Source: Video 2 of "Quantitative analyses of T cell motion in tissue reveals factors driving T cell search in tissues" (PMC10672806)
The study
The authors take tracks of T cells imaged by microscopy in several mouse tissues (lymph node, small intestinal villi, and lung under two inflammatory conditions) and compare how the cells move, using the same measurements for each.

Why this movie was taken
It is the example for the small intestine. Naive P14-GFP CD8 T cells (TCR transgenic, GFP-labelled) were transferred into B6 mice, which were infected with lymphocytic choriomeningitis virus (LCMV) one day later. The jejunum was imaged in situ by two-photon laser scanning microscopy at day 8 after infection. P14-GFP T cells are cyan; Hoechst (blue), injected before imaging, labels nuclei. Single panel. Scale bar 30 µm. The printed clock runs from 0:00 to 25:55, read here as minutes:seconds; the unit is not stated. The first and last frames show rather different views; whether this is drift or a change of field or clip is not stated.

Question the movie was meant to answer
How do effector CD8 T cells move within the villi at this stage of infection, in speed, direction and time spent in one place?

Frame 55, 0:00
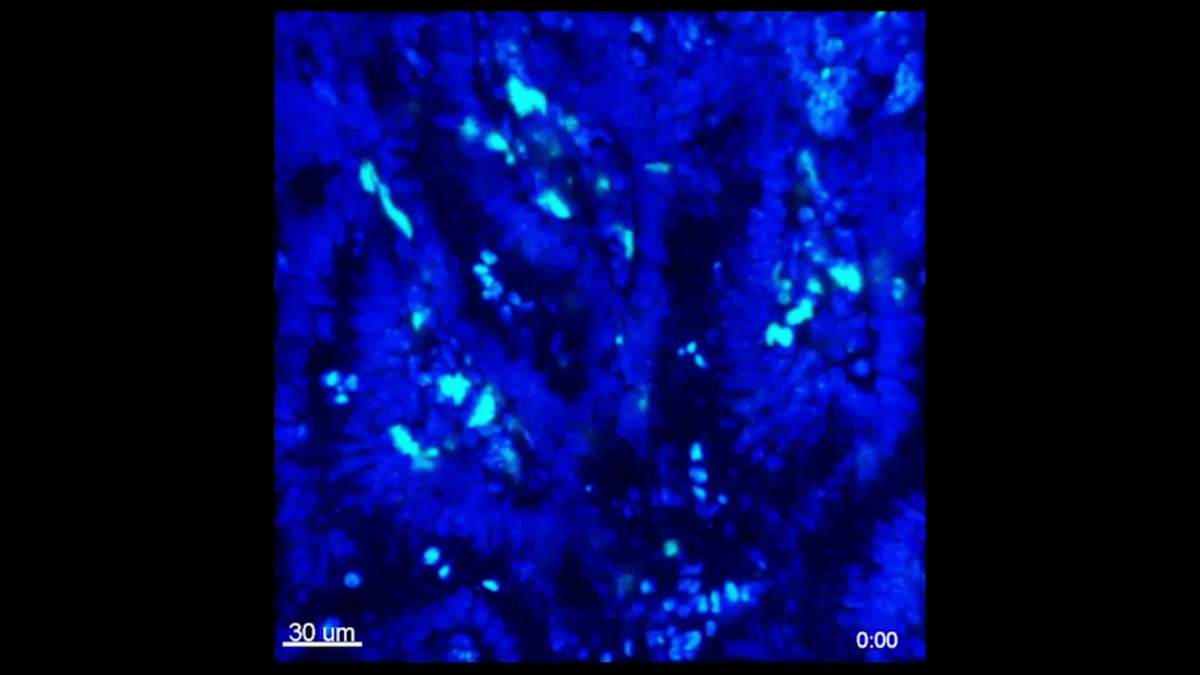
The jejunal villus is a finger of lamina propria, with capillaries, a lacteal, stroma and immune cells, sheathed by one layer of absorptive epithelium. P14 CD8 T cells recognise an LCMV glycoprotein peptide. From other work, priming in lymphoid tissue expands them and induces α4β7 integrin and CCR9, which let them leave the blood in the gut; some then enter the epithelium, and some persist as resident memory cells. Day 8 is near the effector peak, so the movie asks whether cells newly arrived in this confined tissue patrol it or stay put.

Hoechst shows several villi cut obliquely, with epithelial nuclei lined up in palisades and dark gaps that are probably intervillous lumen. The GFP-positive T cells are already in the tissue, mostly clustered in what look like villus cores. Many are compact, about 10–15 µm across, while one slender profile stretches roughly 35 µm. It may be a single cell squeezing along a stromal or vascular track, or two cells end to end. Elongation suggests migration, but one frame cannot show it.

The small, intensely Hoechst-stained bodies in the gaps are more likely condensed nuclei of shed or dying cells than T cells, so brightness alone does not identify a P14 cell.

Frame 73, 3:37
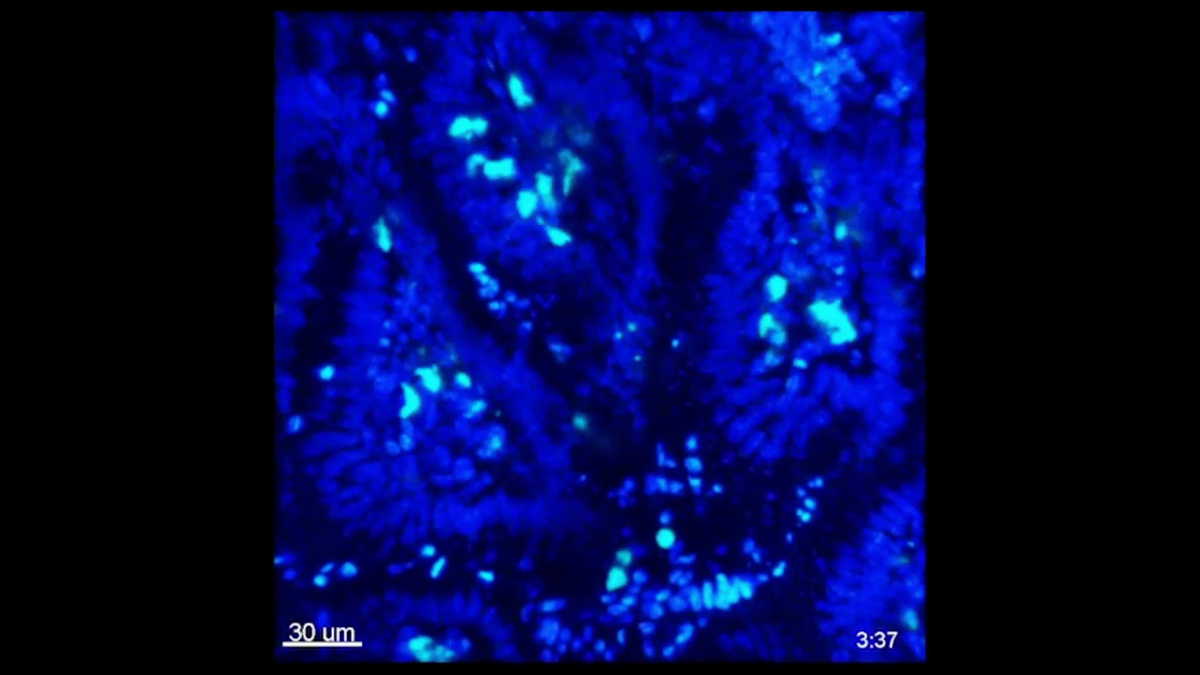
The P14 cells are actively migrating inside the villus cores, and neighbours in the same tissue behave differently. The slender profile resolves into two separate cells, settling the earlier question in favour of two cells end to end. The trailing one stays elongated and advances about 20 µm along the core, roughly 6 µm/min, toward where epithelial nuclei fan out, probably the tip. The leading cell advances, then fades, probably leaving the focal plane. Moving in file suggests a shared path along stroma or a vessel, driven by actomyosin.

In the neighbouring core one T cell barely leaves its spot, and another bends into a lobed shape and rounds up again with little net travel. Such lingering could be antigen recognition, adhesion or simple confinement; this movie cannot separate them. Clusters reshuffle, but I see no clear crossing into epithelium.

The round GFP-like bodies in the lumen brighten without travelling, so they are probably shed or dying cells; newly visible nuclei nearby suggest a focal shift.

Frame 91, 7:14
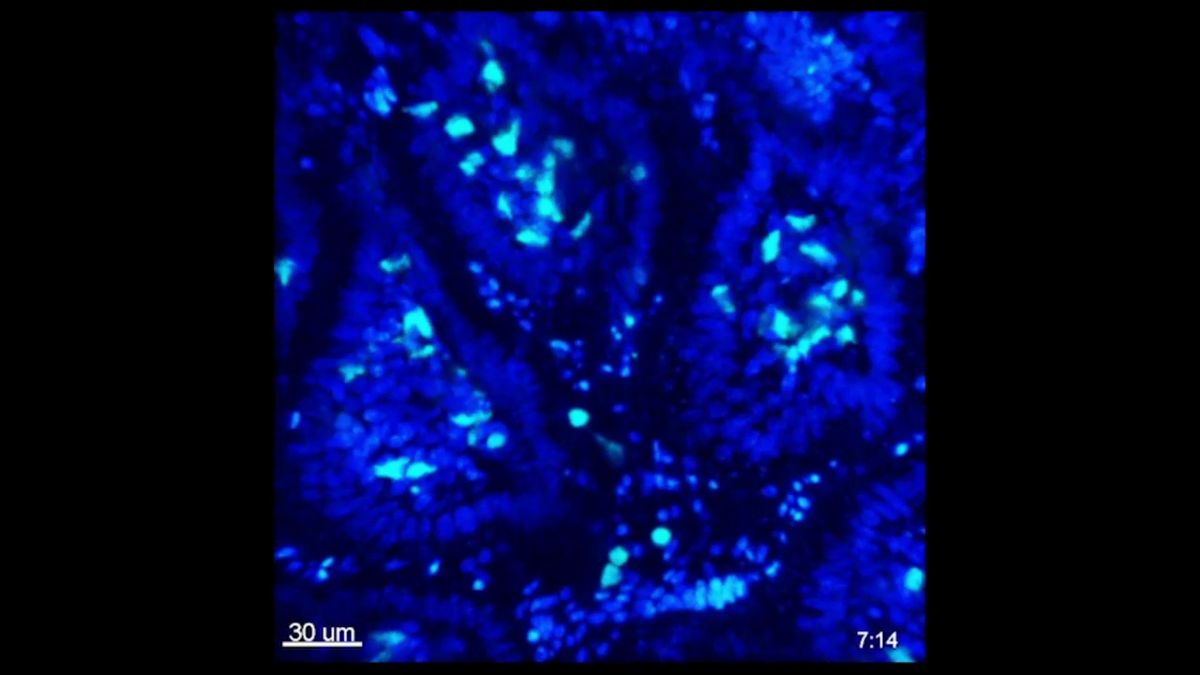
The P14 cells are moving in a stop-and-go way, so the same cell can patrol and then linger. In the lower-left villus, one slides about 14 µm towards the tip in the first two minutes (about 8 µm/min), then stops, shortens and turns crosswise. Deeper in that core, two cells settle side by side beside the tip epithelium. Contact with antigen-bearing cells, adhesion to stroma or a physical barrier could all cause such pauses.

In the upper villus, the bilobed body separates into two cells, and the slender one creeps towards the epithelial margin. They were probably overlapping cells; no mitotic figure suggests division. On that villus's flank a T cell appears across the outer part of the epithelial band at 4:13, moves about 10 µm inward in just over a minute, then stays near there, dimmer. It is an intraepithelial candidate, though its arrival was not seen.

The right villus now shows roughly twice as many T cells, too fast for proliferation, so cells probably entered the plane, or focus shifted. One appears within its flanking epithelium, a second candidate, again without a visible crossing. The round luminal bodies still go nowhere, supporting shed or dying cells.

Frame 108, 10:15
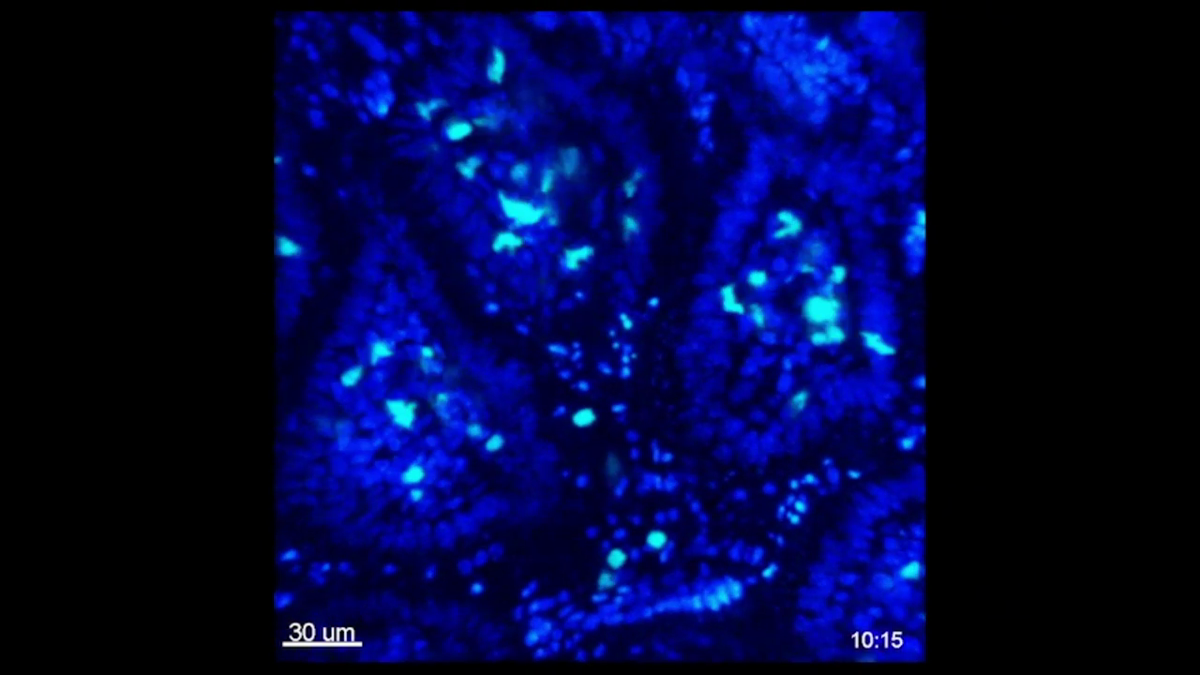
The P14 cells keep searching without a shared direction, and pauses end. In the lower-left villus the pair beside the tip epithelium separates: one stays, while the other appears to turn back about 20 µm toward the core, so that stop was not lasting arrest. Farther from the tip in the same core, a T-cell cluster stretches into an arch and its cells part around a nucleus-poor space. They are probably steering around a lacteal or vessel, which would make tissue architecture part of the guidance.

In the right villus, a bright cell or tight group holds its place for over two minutes while another travels about 15 µm toward the tip and dims. Two cells work at the epithelium in opposite directions. One starts just inside the flank, fades, and reappears stretched through the layer of epithelial nuclei, an outward move that looks like entry. On the opposite flank, the cell seen earlier among epithelial nuclei stays there until about 9:00, then slides inward to the edge of the core. Exchange between epithelium and lamina propria is therefore likely, but the basement membrane is unlabelled, so neither crossing is proven. Luminal nuclei barely shift, so drift is not the cause.

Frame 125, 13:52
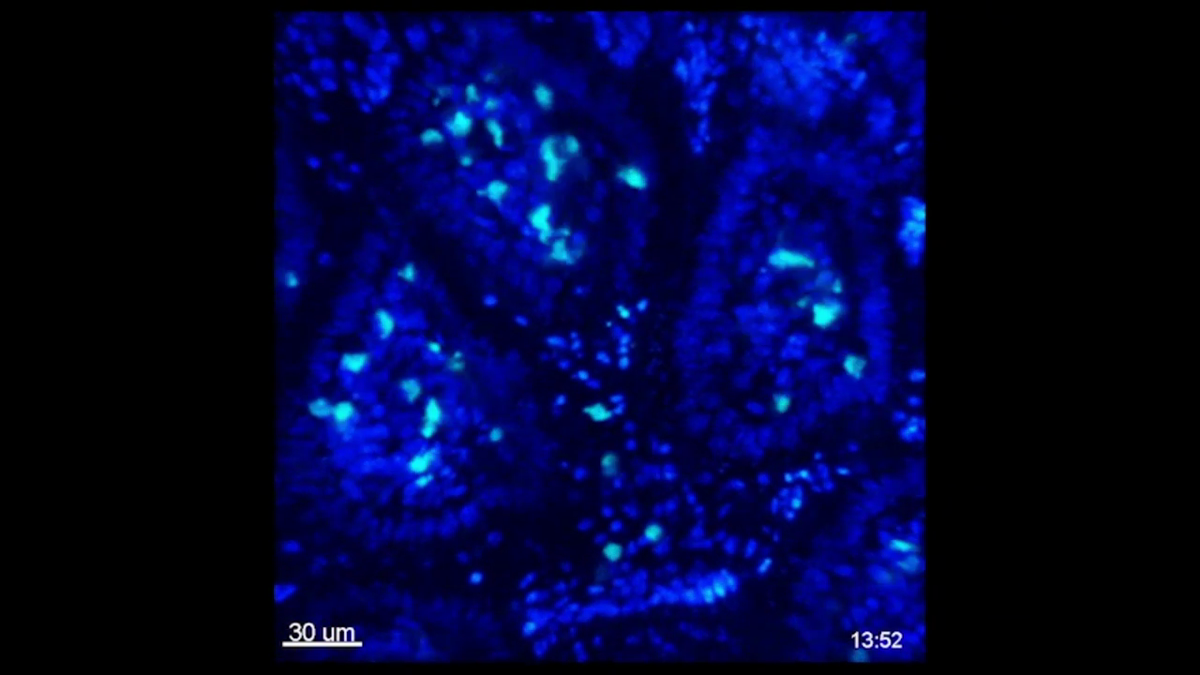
The P14 cells probe the epithelium and come back, so contact with it is not yet commitment. In the right villus, the T cell near the tip crawls about 16 µm outward and by 12:03 lies lengthwise among the tip epithelial nuclei, reaching the luminal side of that layer. It stays about 40 s, then returns roughly 15 µm by 13:52. This resembles brief epithelial entry and exit, although an unlabelled basement membrane and a single optical plane leave overlap in depth possible. The flank cell behaves similarly: after about two minutes among epithelial nuclei it slides some 12 µm to their inner margin.

In the upper villus, a compact central cluster draws into a file about 50 µm long beside a nucleus-poor strip, then loosens, which would fit a lacteal or vessel edge as guide. A T cell in that villus's flanking epithelium stays put, elongated, for over three minutes.

In the lower-left villus, one T cell covers about 18 µm toward the tip in under two minutes, while the tip cell remains, changing shape: arrested but active.

One luminal body becomes irregular and shifts about 6 µm, so the "shed or dying" label is less secure for that one.

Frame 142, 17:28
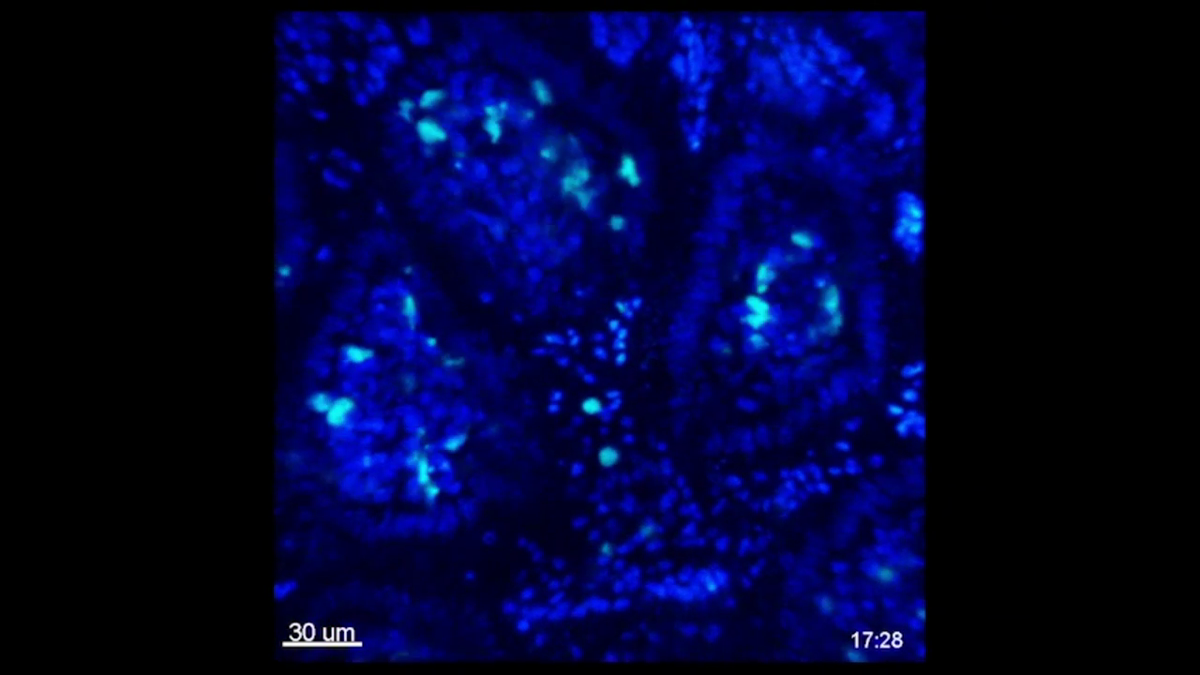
The P14 cells now show how villus architecture may channel them: in the right villus several line up as a ring about 30 µm across around a nucleus-poor centre, probably the wall of a lacteal or vessel. The gap was already in this core before the ring formed, so the cells are arranging themselves around an existing structure. The outline fills in over nearly two minutes from 15:03, but several cells appear within one 36 s interval, so some probably came from another depth. Real movement follows along the inner arc, where one cell appears to cover roughly 10 µm in a little over a minute.

In the lower-left villus a T cell elongates and runs about 20 µm away from the tip in under two minutes (roughly 12 µm/min), while the pair at its flank stays put: fast search and arrest coexist.

In the upper villus the file fades and nuclei replace its space, again suggesting a focal change; the flank cell still lingers. The right-villus flank cell dims, and a cell, probably the same one, shows among the tip-side epithelial nuclei at 15:03–15:40, then disappears: likely another visit to the epithelium, but not a proven one. The irregular luminal body rounds up without travelling, so its identity stays open.

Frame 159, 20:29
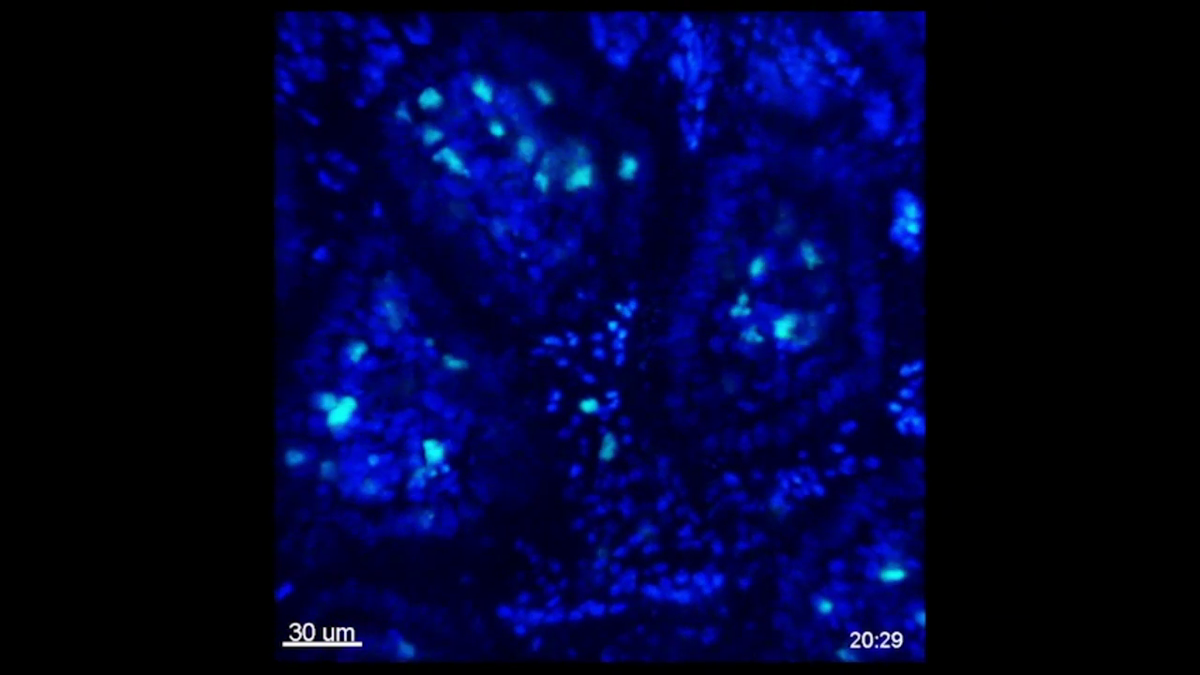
P14 cells keep circulating around the same structure in the right villus. Within one 36 s interval the inner arc draws out into a file, then breaks up as cells gather along the tip-facing edge, where one bends into a crescent about 13 µm long. Cells occupy the left edge again by the end. In this interval the outline outlasts any one arrangement of cells, supporting a lacteal or vessel border as guide, though dense packing prevents reliable tracking. Outside it, a dim cell creeps about 10 µm toward the epithelium over 2–3 minutes and fades.

In the lower-left villus, a GFP-positive body only about 5 µm across lies within the tip epithelium, in its luminal half, for about a minute, then dims. It could be a T cell partly in the plane, so it is another intraepithelial candidate without a visible entry. The flank pair stays arrested.

In the upper villus, cells spread apart and more are visible, probably through local movement plus changes in depth. Its flank cell, at the inner part of the epithelial band, has now lingered over nine minutes and possibly sixteen, rounding up, so search and prolonged arrest persist together.

The lower luminal body deforms again without travelling far, so it could be a living cell.

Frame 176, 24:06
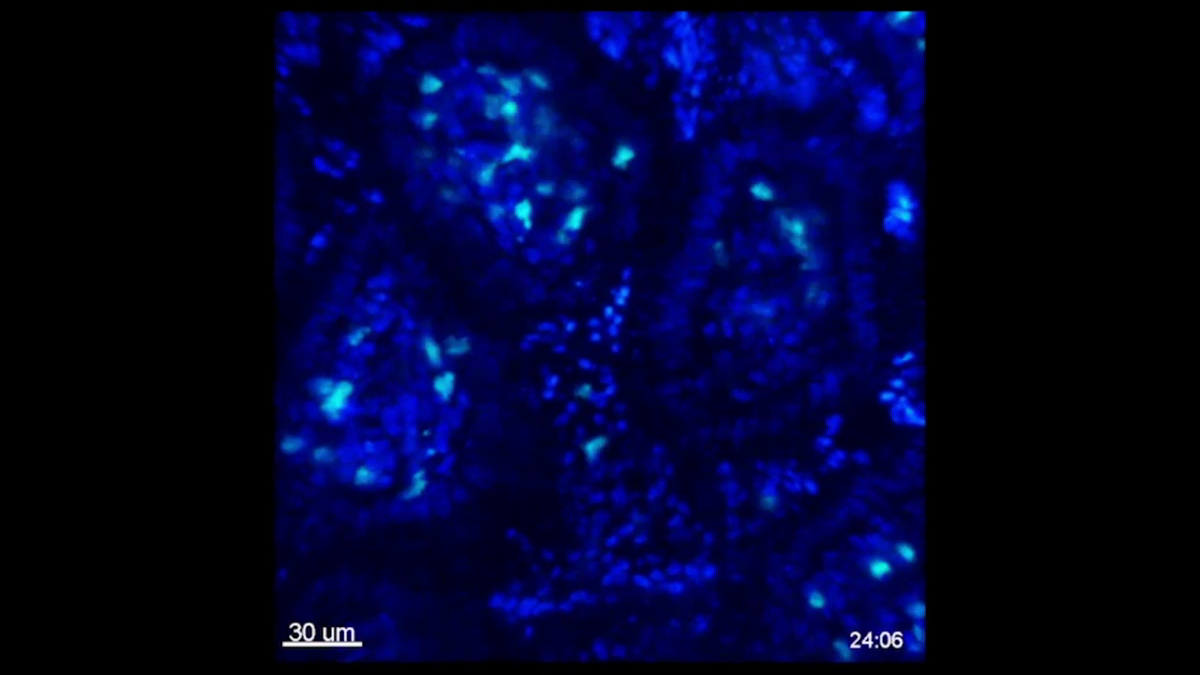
The P14 cells keep alternating between arrest and search. In the lower-left villus, one T cell waits almost two minutes, bending and becoming lobed. It then runs along the core margin and pulls up near two others. Because the whole tissue shifts about 5 µm the same way, the run is about 15 µm in just over a minute, roughly 13 µm/min, no faster than earlier runs. A pause is thus not commitment, and the cell probably stayed polarity-competent during it. The bright flank pair never leaves.

At the tip of that villus, a T cell brightens at the inner face of the epithelium, about 8 µm from where the small intraepithelial body dimmed. It flattens against this boundary, slides about 6 µm one way and turns back. It may be the same cell leaving the epithelium, but the dim interval breaks its identity.

In the upper villus, a bright body separates into two cells, probably previously overlapping, as the lead one covers about 12 µm against the tissue drift, so this is real migration. The flank cell has lingered about 13 minutes, possibly 20, while changing shape.

In the right villus, the lower arc of the ring is lost and nuclei fill its hollow, so the ring's visibility depended partly on depth. Remaining cells form a file along one side.

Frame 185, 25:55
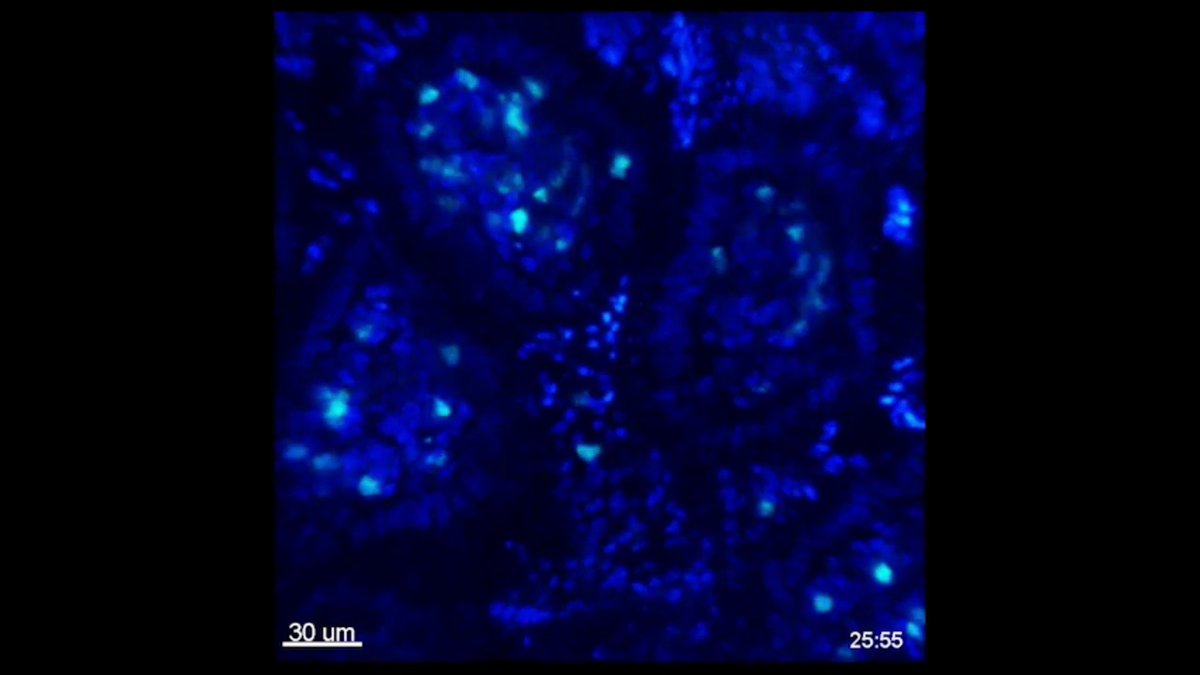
The P14 cells end the movie still switching between search and arrest, and even close encounters are brief. In the lower-left villus, the elongated cell of the trio appears to slide about 10 µm relative to the tissue in one 36 s interval and meets its bright neighbour. They form a two-lobed body, but only one compact cell remains by the end; its partner moved off or left the focal plane. This looks more like crossing paths than stable clustering. The cell at the inner face of the tip epithelium moves about 12 µm back into the core, against the slight tissue drift, so contact with the epithelium did not hold it. The bright flank pair keeps its place.

In the right villus, the file spreads into a curved row about 40 µm long, again supporting a lacteal or vessel edge as guide. Thin, dim arcs along the upper villus may be stretched cells, a capillary or matrix; they cannot be identified here.

The upper flank cell has now stayed nearly 15 minutes, possibly over 21. Fast runs, edge-following and long arrests coexist. Several cells entered or left the layer of epithelial nuclei in projection, yet without a labelled basement membrane no crossing is proven, and the arrests remain unexplained.

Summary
By day 8 of LCMV infection, P14 effector CD8 T cells are already in the villi, mostly in the lamina propria cores. They search these small compartments by stop-and-go migration, probably actomyosin-driven. By 3:37 one cell advances at about 6 µm/min while a neighbour barely moves; by 10:15 a cell paused beside the tip epithelium appears to turn back. Some also probe the epithelium: one stretches through the flank nuclei near 10:15–10:50 and withdraws, another lies among the tip nuclei near 12:03–12:39 and returns to the core by 13:52, and one at the epithelium's inner face rejoins the core by 25:55. These look like brief visits, but with no labelled basement membrane no crossing is proven. Cells arch, file or ring around nucleus-poor spaces that may be lacteals or vessels; in the right villus this gap preceded the ring seen near 17:28. A flank pair stays put and an upper flank cell lingers at least 15 minutes. Changing cell numbers mostly reflect depth shifts. In other LCMV work, P14 cells at days 6 and 8 neighbour mainly lamina propria immune cells and fibroblasts, and enterocytes later (PMC11903307).

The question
The movie answers this partly. Speed varies widely: conspicuous runs reach about 6–13 µm/min (3:37, 7:14, 17:28, 24:06), if the clock reads minutes:seconds, and perhaps 17 µm/min over one 36 s step (near 24:42). Drift-corrected steps of separable cells have medians near 3–4 µm/min in the upper and lower-left villi and 6 in the right, where crowding may cause mismatches; small luminal nuclei give 0.7. Direction is mixed: cells move toward the tip, away from it and along core margins, with reversals (10:15, 13:52) and no evident shared heading. Residence ranges from pauses of about two minutes (24:06) to at least 15 minutes, possibly over 21 (upper flank cell). The field is continuous from start to end: about 15 µm of drift, including one 5 µm jump before 23:30, and gradual depth change alter the view. GFP and Hoechst both dim, so late losses are ambiguous. Distributions and turning angles need drift-corrected 3D tracks.

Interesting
1. Edge-following. T cells repeatedly outline nucleus-poor spaces (10:15, 13:52, 17:28, 25:55), so a lacteal or vessel wall may guide or exclude them. Confidence is moderate for edge association, low for structure identity. Label LYVE-1, CD31 and collagen, then compare tracks with randomised positions in 3D.

2. Epithelial visits and arrest. Some T cells enter the layer of epithelial nuclei and leave within minutes, while the upper flank cell stays in or against that layer, changing shape. Antigen recognition, integrin adhesion or early retention could separate the two. Confidence is high for lingering, moderate for visits, low for cause. Label the basement membrane, image calcium or Nur77 reporters, and block E-cadherin–CD103 binding or peptide–MHC recognition.

3. GFP-like bodies in the lumen. Round bodies between villi mostly stay put, but at least one deforms (13:52, 20:29). They could be shed T cells, dying epithelium or autofluorescent debris. Confidence in identity is low. Use spectral imaging, GFP and CD8 staining, a viability dye, and uninfected or no-transfer controls.

